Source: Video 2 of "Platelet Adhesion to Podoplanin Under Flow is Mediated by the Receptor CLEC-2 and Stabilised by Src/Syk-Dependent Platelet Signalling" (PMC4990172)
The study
The authors perfuse human or mouse blood over lymphatic endothelial cells or recombinant podoplanin, a ligand of the platelet receptor CLEC-2, and test how shear and platelet signalling relate to platelet adhesion.

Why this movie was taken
It follows single adhesion events in real time on purified protein, without endothelial cells. Heparinised human whole blood, labelled with the fluorescent dye DiOC6 (shown in grey), flows at 50 s-1 over channels coated with human Fc-podoplanin. Antibody IV.3 blocks the platelet Fc receptor FcγRIIA. Blood was pre-treated for 10 min. Four panels: upper left, vehicle; upper right, 9 µM Integrilin (αIIbβ3 integrin blocker); lower left, 10 µM dasatinib (Src kinase inhibitor); lower right, 30 µM PRT060318 (Syk inhibitor). Widefield fluorescence, 20x objective, one image every 250 ms (200 ms exposure) for 1 min; clock in seconds. No scale bar.

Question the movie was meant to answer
How do platelets interact with the podoplanin surface over time under flow, and does this differ between the four treatments?

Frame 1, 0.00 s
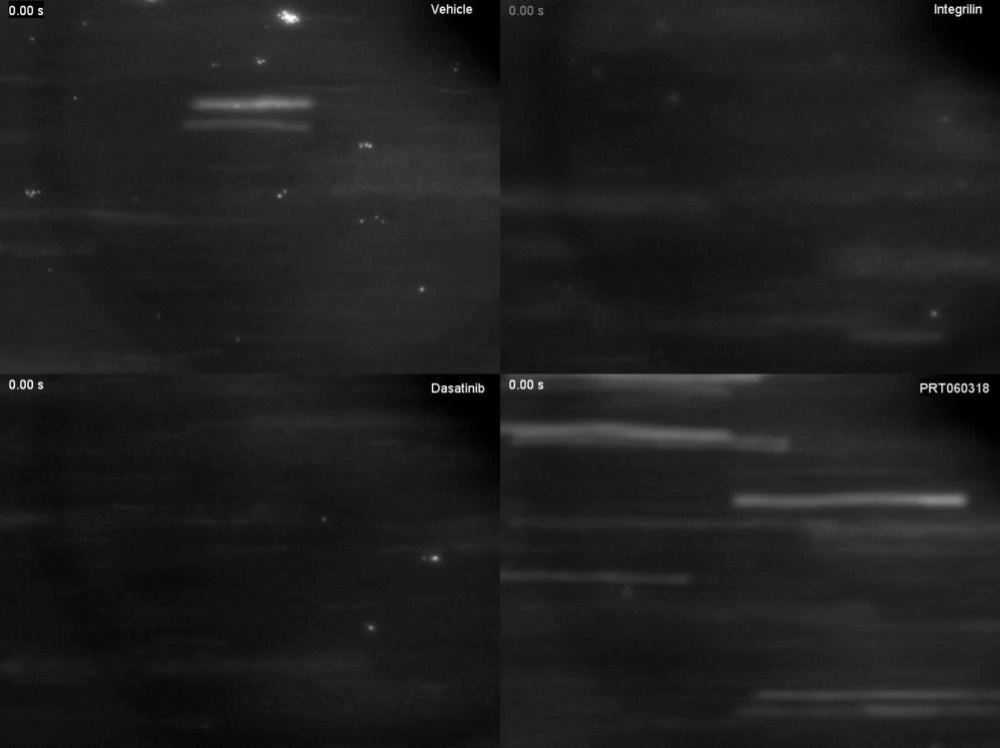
Platelets in flowing blood are meeting podoplanin, with no endothelial cells present, so capture should depend mainly on the platelet receptor CLEC-2. IV.3 prevents FcγRIIA from engaging the protein's Fc tail. From other work, podoplanin clusters CLEC-2, Src-family kinases and Syk relay the signal through its cytoplasmic hemITAM and PLCγ2, and αIIbβ3 then switches to its high-affinity state, allowing firm adhesion and aggregation. The inhibitors test whether CLEC-2 binding alone can hold a platelet at this low shear, or whether kinase signalling or the integrin must reinforce it.

Adhesion is already under way in vehicle: platelets appear as compact points, so they barely moved during the 200 ms exposure. Several sit in small groups, and one larger bright cluster is probably an aggregate. Dasatinib-treated blood shows only two or three clear points, Integrilin a few dim, blurred ones that may be partly out of focus, and PRT060318 hardly any.

Cells still carried by the flow smear into streaks. The thick, bright ones, most prominent with PRT060318, are probably leukocytes, which DiOC6 also labels; unlabelled red cells are invisible. One frame cannot separate stable adhesion from brief tethering, nor show that the drugs caused these differences.

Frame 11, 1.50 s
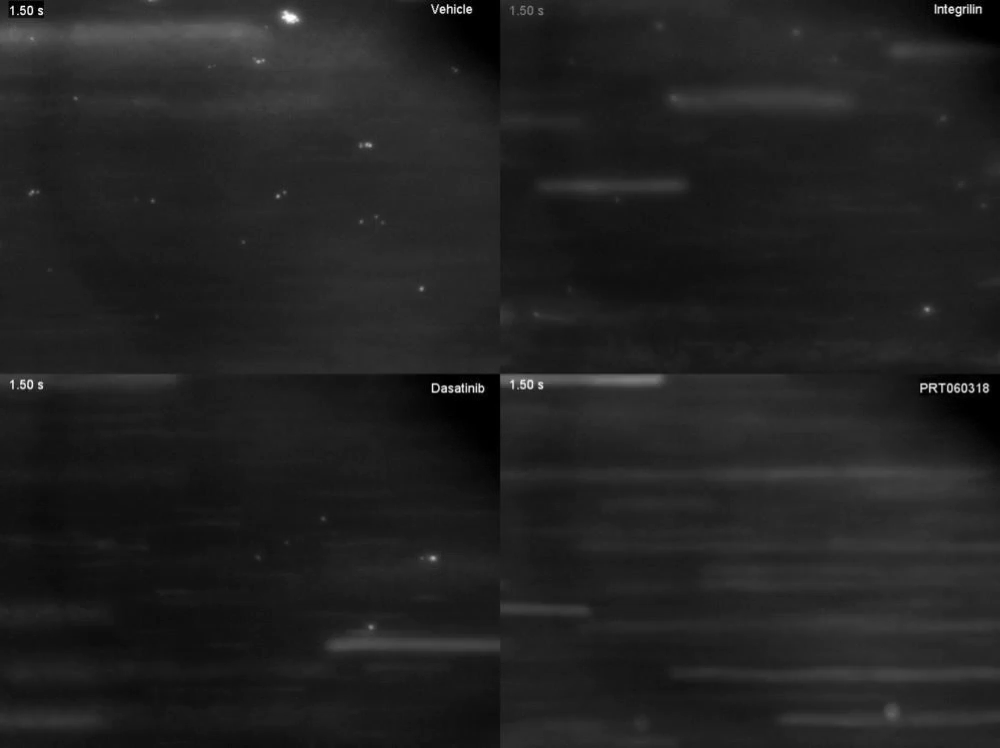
Most platelets on podoplanin in vehicle blood are held stably, not just touching in passing: the main groups, the large bright cluster and several single cells keep their places for 1.5 s while blood streams past. A few dim platelets come and go, so capture and release continue around this stable population.

In dasatinib-treated blood the three initial platelets also stay put. One faint newcomer holds from about 0.25 s and a second for the last half second. CLEC-2 binding may therefore retain some platelets without Src-family signalling, although the movie cannot show that kinase block is complete.

With Integrilin, one bright platelet slips by roughly its own width early on, then holds; several dim ones persist or appear, so αIIbβ3 is probably not essential for initial attachment. Their sharper outlines now suggest focus hid some at the start.

PRT060318 still shows no clearly persistent platelet. A large round body appearing now may be a slowed leukocyte or an out-of-focus platelet. Poor focus could hide others, so Syk dependence remains unproven.

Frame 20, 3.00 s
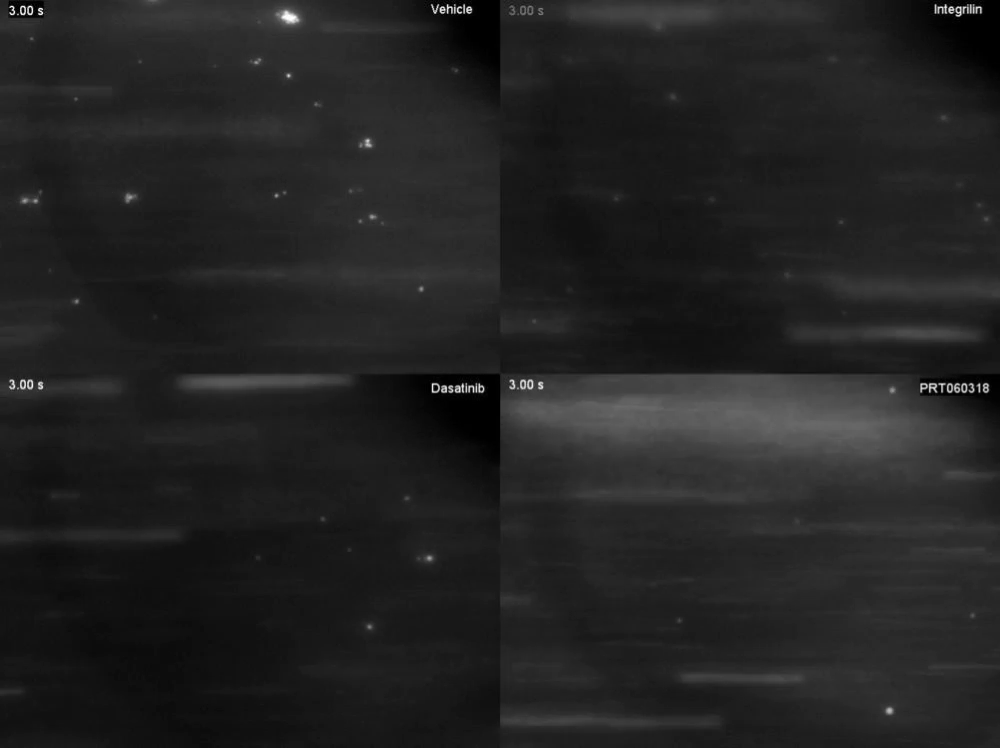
Platelet groups in vehicle blood are now forming, breaking up and re-forming. Some gain members, and several single platelets land and then hold. A compact bright group assembles around 2 s beside an earlier single, while the older group downstream on nearly the same streamline loses two of its three members by 2.75 s. By 3 s the bright clump has left its site, and a bright pair sits on its line beside that older group's remaining member. The clump was therefore probably released and caught again within a quarter second, and the downstream group was replaced more than enlarged. Another bright arrival stays at the upstream site. Platelets held beside others would fit αIIbβ3-mediated cohesion after CLEC-2 signalling, though nearby podoplanin binding could look the same.

Integrilin-treated platelets still attach, mostly singly. Several dim ones persist, but the brightest lets go at about 2.5 s and others last only a frame.

With dasatinib, the main platelets stay put and a newcomer slips slightly, then holds from about 2 s, without clear group growth.

My earlier doubt about PRT060318 is partly resolved: the round body stayed in place and sharpened into a compact point with better focus, so it is probably an adherent platelet. Other points emerge too, so earlier frames underestimated adhesion with Syk blocked.

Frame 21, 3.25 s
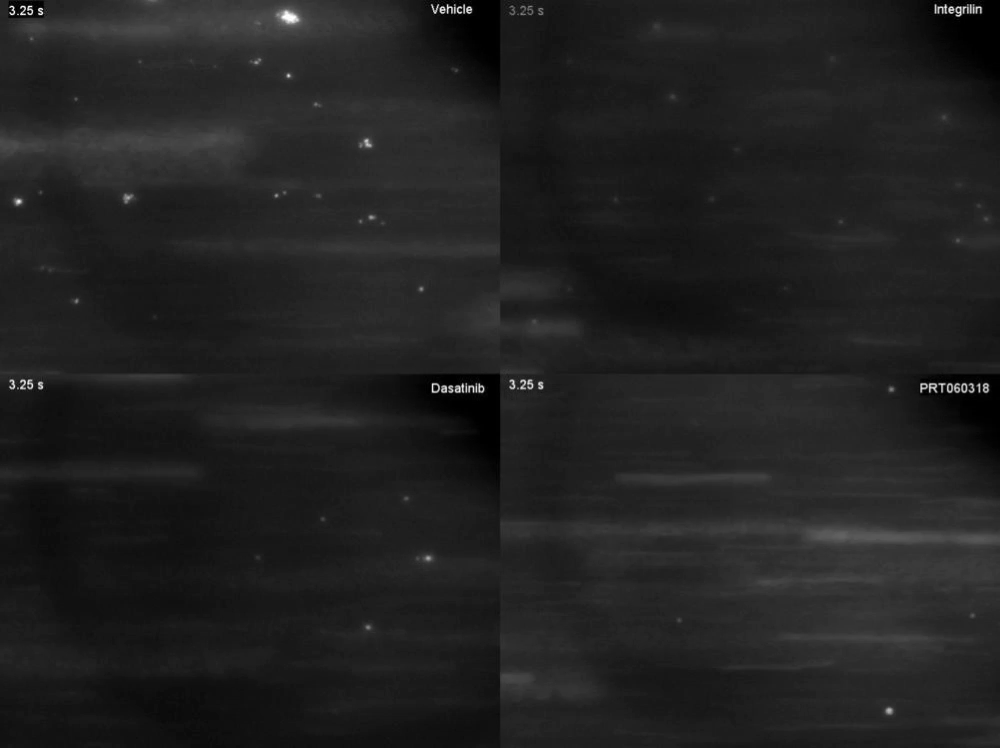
Attachment to podoplanin in vehicle blood is firm but not fixed. In the group furthest downstream, the two bright platelets that had just arrived shift along the flow axis by about a platelet width or more and pack into one brighter clump, while the dimmer older member stays put. Probably some of the pair's few new CLEC-2 bonds gave way and it was dragged until it re-anchored, held together by platelet-platelet contacts, perhaps through αIIbβ3. Elsewhere in vehicle, one dim platelet vanishes while another appears a short way along the same line, possibly the same cell released and recaptured. The large cluster and most other groups hold.

Integrilin-treated platelets still land singly, with a few new dim points, while at least one earlier point is lost, so capture continues without visible grouping. With dasatinib and PRT060318, the main platelets hold, and each loses one faint point, consistent with brief tethering. One interval cannot rank the drugs by release rate.

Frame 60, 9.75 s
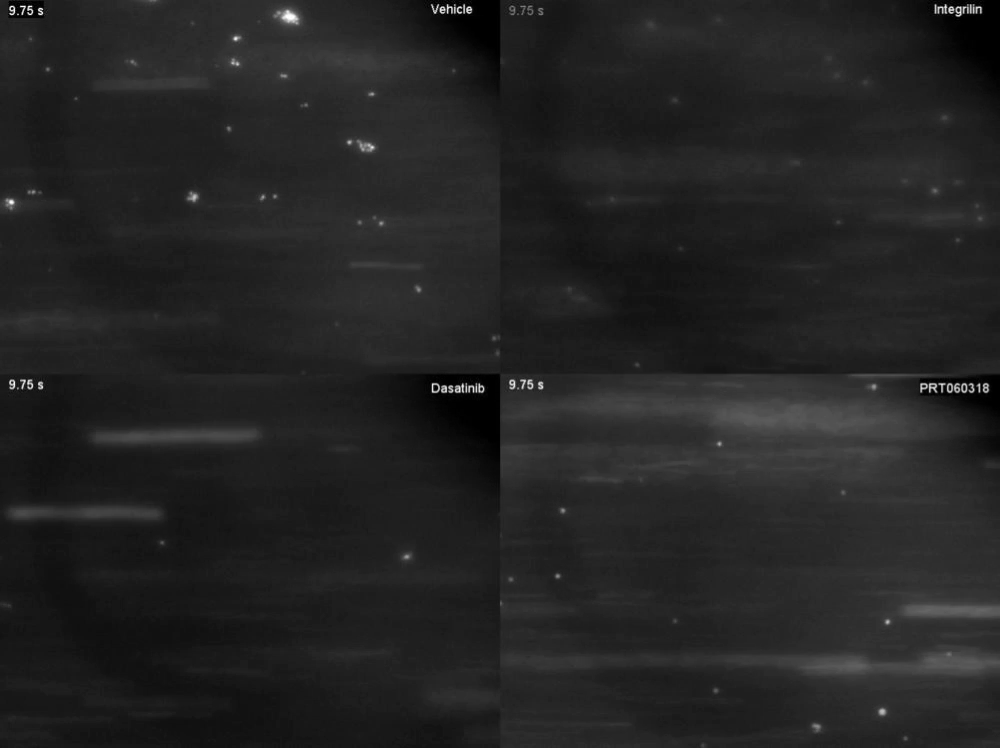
Platelets on podoplanin are creeping downstream while capture continues. In vehicle, one pair slides several platelet widths in small steps, and other platelets and groups shift less in the same direction. The largest cluster holds, perhaps anchored by more bonds. This fits CLEC-2 bonds repeatedly breaking and re-forming. One group disappears early. At 9.50 s a bright clump, trailing a streak from upstream, runs into a small established group; by 9.75 s a compact clump sits about ten platelet widths further downstream and some of that group's members are gone. It probably arrived preassembled and swept some of them along. Another group gains members.

With Syk blocked by PRT060318, adhesion rises from a handful of platelets to about a dozen, including one small clump. Several newcomers hold for 2–3 s, while some pairs and one bright body come and go. Syk therefore seems dispensable for capture and short-term holding, if block is effective.

Dasatinib-treated blood loses all but one of its main platelets, and the survivor slides in steps. A dim newcomer lands at 5.00 s and holds. Src-family signalling may strengthen attachment, but numbers are tiny.

Several Integrilin-treated platelets hold singly throughout, which argues against αIIbβ3 being needed for holding; grouping remains absent.

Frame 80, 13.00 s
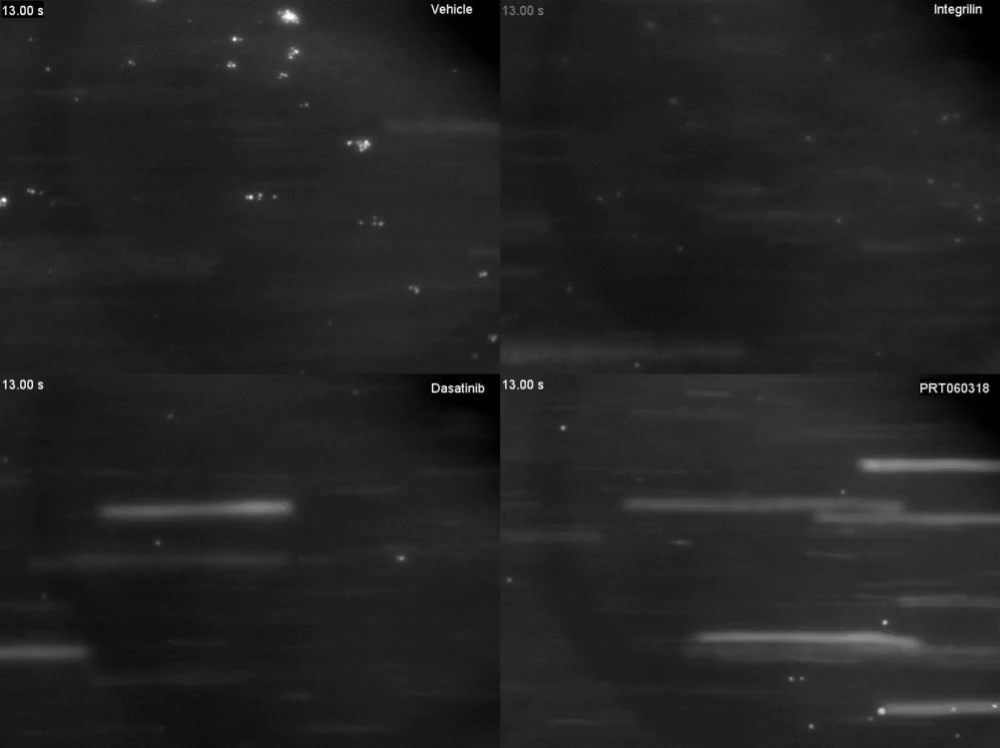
Cohesion between vehicle platelets does not guarantee anchorage to podoplanin. The compact bright clump that had just been caught is lost whole between 10.00 and 10.25 s, when a single streak begins at its site and runs downstream, so its surface bonds probably failed before its platelet-platelet contacts did. Over the same half second, another small group lands beside the large cluster and holds to 13 s, and a nearby pair gains members. Some vehicle platelets and groups creep slightly downstream. Neighbours and the large cluster stay put, which argues against stage drift and for uneven bond numbers.

With PRT060318, losses and arrivals roughly balance at about a dozen platelets. The small clump sheds all but one member and several singles go, but at least five platelets persist throughout and a new pair holds for over a second. Syk may therefore help prolong adhesion rather than start it.

With dasatinib, the bright survivor slips slightly, the dim platelet persists, and two further newcomers hold to 13 s, so retention is not abolished. Integrilin-treated platelets keep exchanging around many stable, mostly single cells, still without clear clumps.

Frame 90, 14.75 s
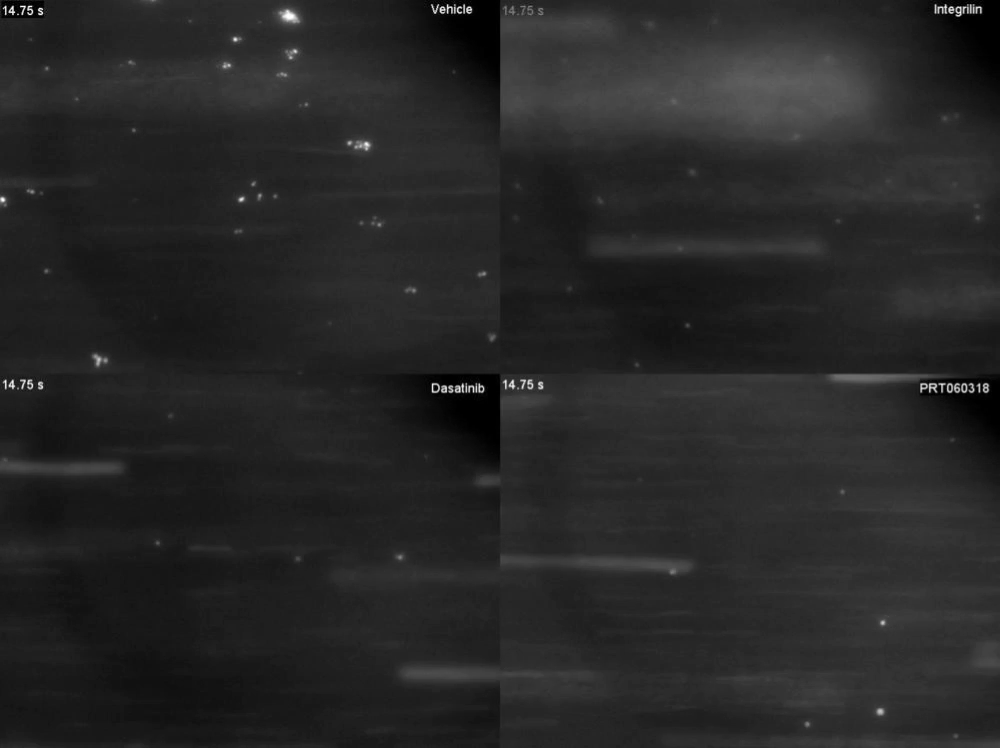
A small platelet clump lands ready-made on podoplanin in vehicle blood: its site is empty at 14.25 s, a blurred body is slowing there at 14.50 s, and a compact multi-platelet group sits there at 14.75 s. It may have come from a group released upstream, so cohesion that outlasts detachment could reseed the surface. The central group also gains a neighbour, and its leading platelets slide downstream. A bright cell, probably a leukocyte, travels the same way in PRT060318 blood, supporting that direction. It nearly stops at 13.25 s, then moves on.

Slipping does not require αIIbβ3: one Integrilin-treated platelet holds until 14.25 s, shifts about its own width downstream by 14.50 s and is gone by 14.75 s, while others stay put. New singles land without clumping.

With dasatinib, five platelets persist or land early and hold, and another lands late. With PRT060318, the pair briefly gains a third member at 14.25 s and then all three leave; several singles remain, so Syk block still permits holding for seconds.

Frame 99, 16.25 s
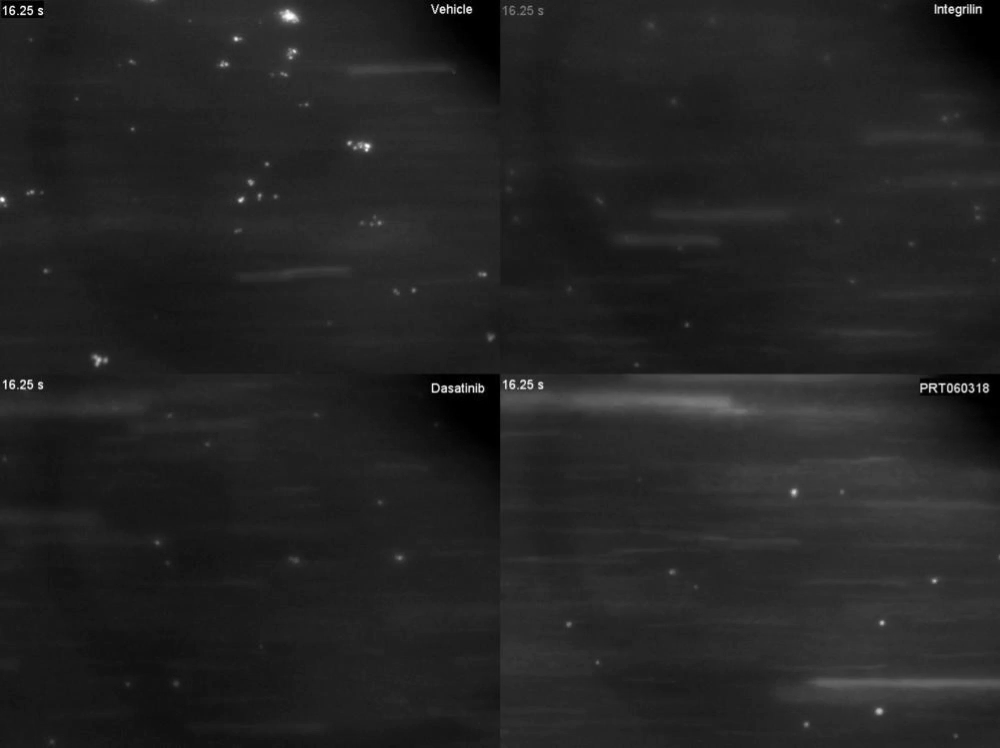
A vehicle clump now comes apart while both parts stay on podoplanin. Between 15.50 and 15.75 s one member slides about two platelet widths downstream and stops, leaving its partner in place. Contact between these platelets was therefore weaker than the partner's anchorage, or they were merely neighbours. This qualifies my idea that cohesion outlasts surface bonds: either link can fail first. Other vehicle groups mostly hold or creep slightly, and one new platelet lands beside the central group.

Capture rises with both kinases blocked. Dasatinib-treated blood goes from about four clear platelets to around ten. The earlier ones stay, one newcomer holds from 15.50 s and another from 15.75 s. PRT060318 gains several in the last half second, including a bright body that may be a small clump, while its older singles persist. This favours CLEC-2 binding without full signalling, though the latest arrivals may be brief tethers.

Integrilin-treated platelets still exchange singly: one bright cell leaves by 15.25 s, another lands by 15.75 s and holds, and many stay put.

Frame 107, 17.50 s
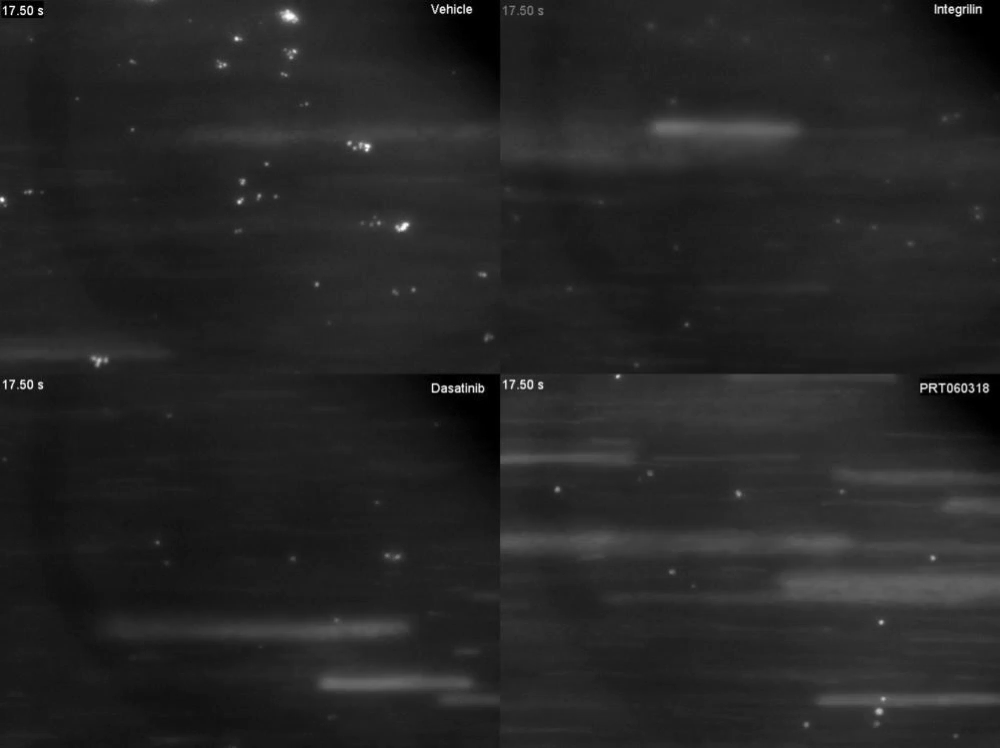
A second preassembled platelet clump lands on podoplanin in vehicle blood. A bright body is arriving, tail upstream, at 17.00 s; it sits beside a sparse group by 17.25 s and holds to 17.50 s. Growth here therefore includes delivery of whole clumps, perhaps released upstream, as well as one-by-one recruitment. Just above the central group's brightest member, a platelet or pair slides about its own width downstream and re-anchors.

With dasatinib, the late rise only partly reverses: a few newcomers are gone by 17.50 s, consistent with brief tethers, but at least three others stay beside the earlier singles. Two platelets now show a close neighbour, though one of these neighbours is gone again by 17.50 s. Src-family block therefore leaves both holding and brief pairing possible.

The bright PRT060318 body that I suggested might be a clump leaves by 16.50 s. Another platelet is lost, and a replacement lands on an adjacent streamline and holds, which points to fresh capture rather than sliding. Several others arrive from 17.00 s, so Syk block leaves capture active but turnover high.

Integrilin-treated platelets largely stay put as singles, with minor exchange.

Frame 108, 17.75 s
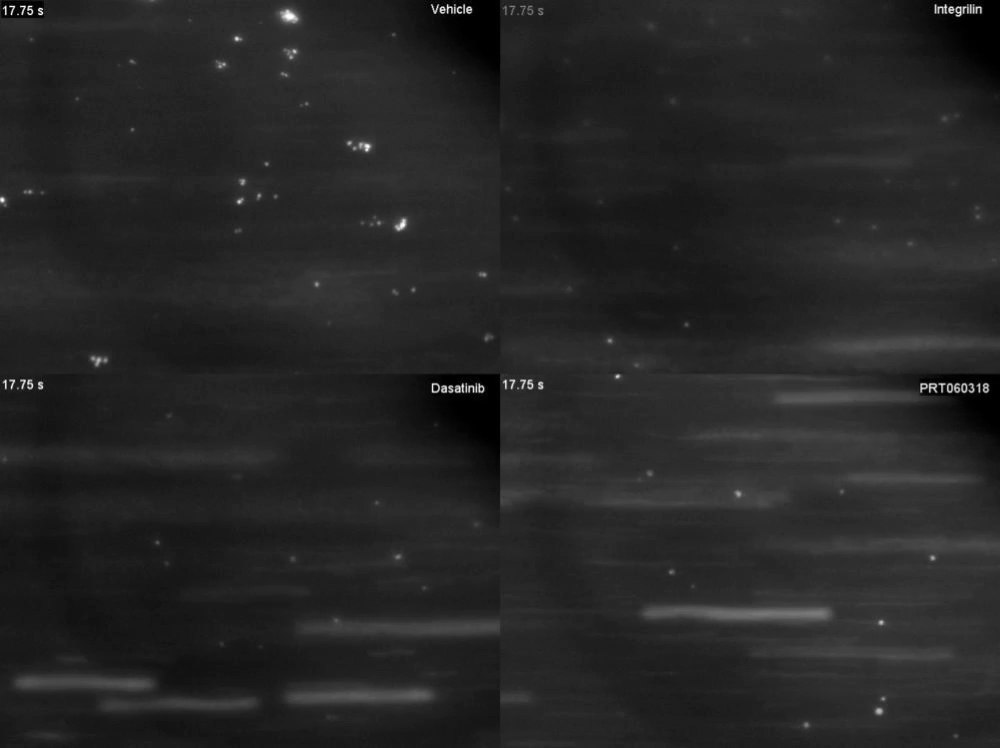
The newly delivered vehicle clump probably settles by rearranging its own contacts. Beside the sparse group, its outline changes from stretched along the flow to shorter and more upright while the cluster stays essentially in place. Its members may be pivoting around the firmest anchors as weaker CLEC-2 bonds give way, although losing one platelet could look similar. The other vehicle groups hold, and a dim single appears upstream.

With dasatinib, the close pair becomes a single: the downstream member has gone and its neighbour stays, so the two were at most weakly joined. Several faint platelets appear nearby, so contact continues with Src kinases blocked, but one frame cannot tell holding from tethering.

One clear PRT060318 platelet lets go while most others stay put, showing uneven anchorage rather than general release. A brighter single appears in Integrilin-treated blood, still without a clump, as most earlier singles hold.

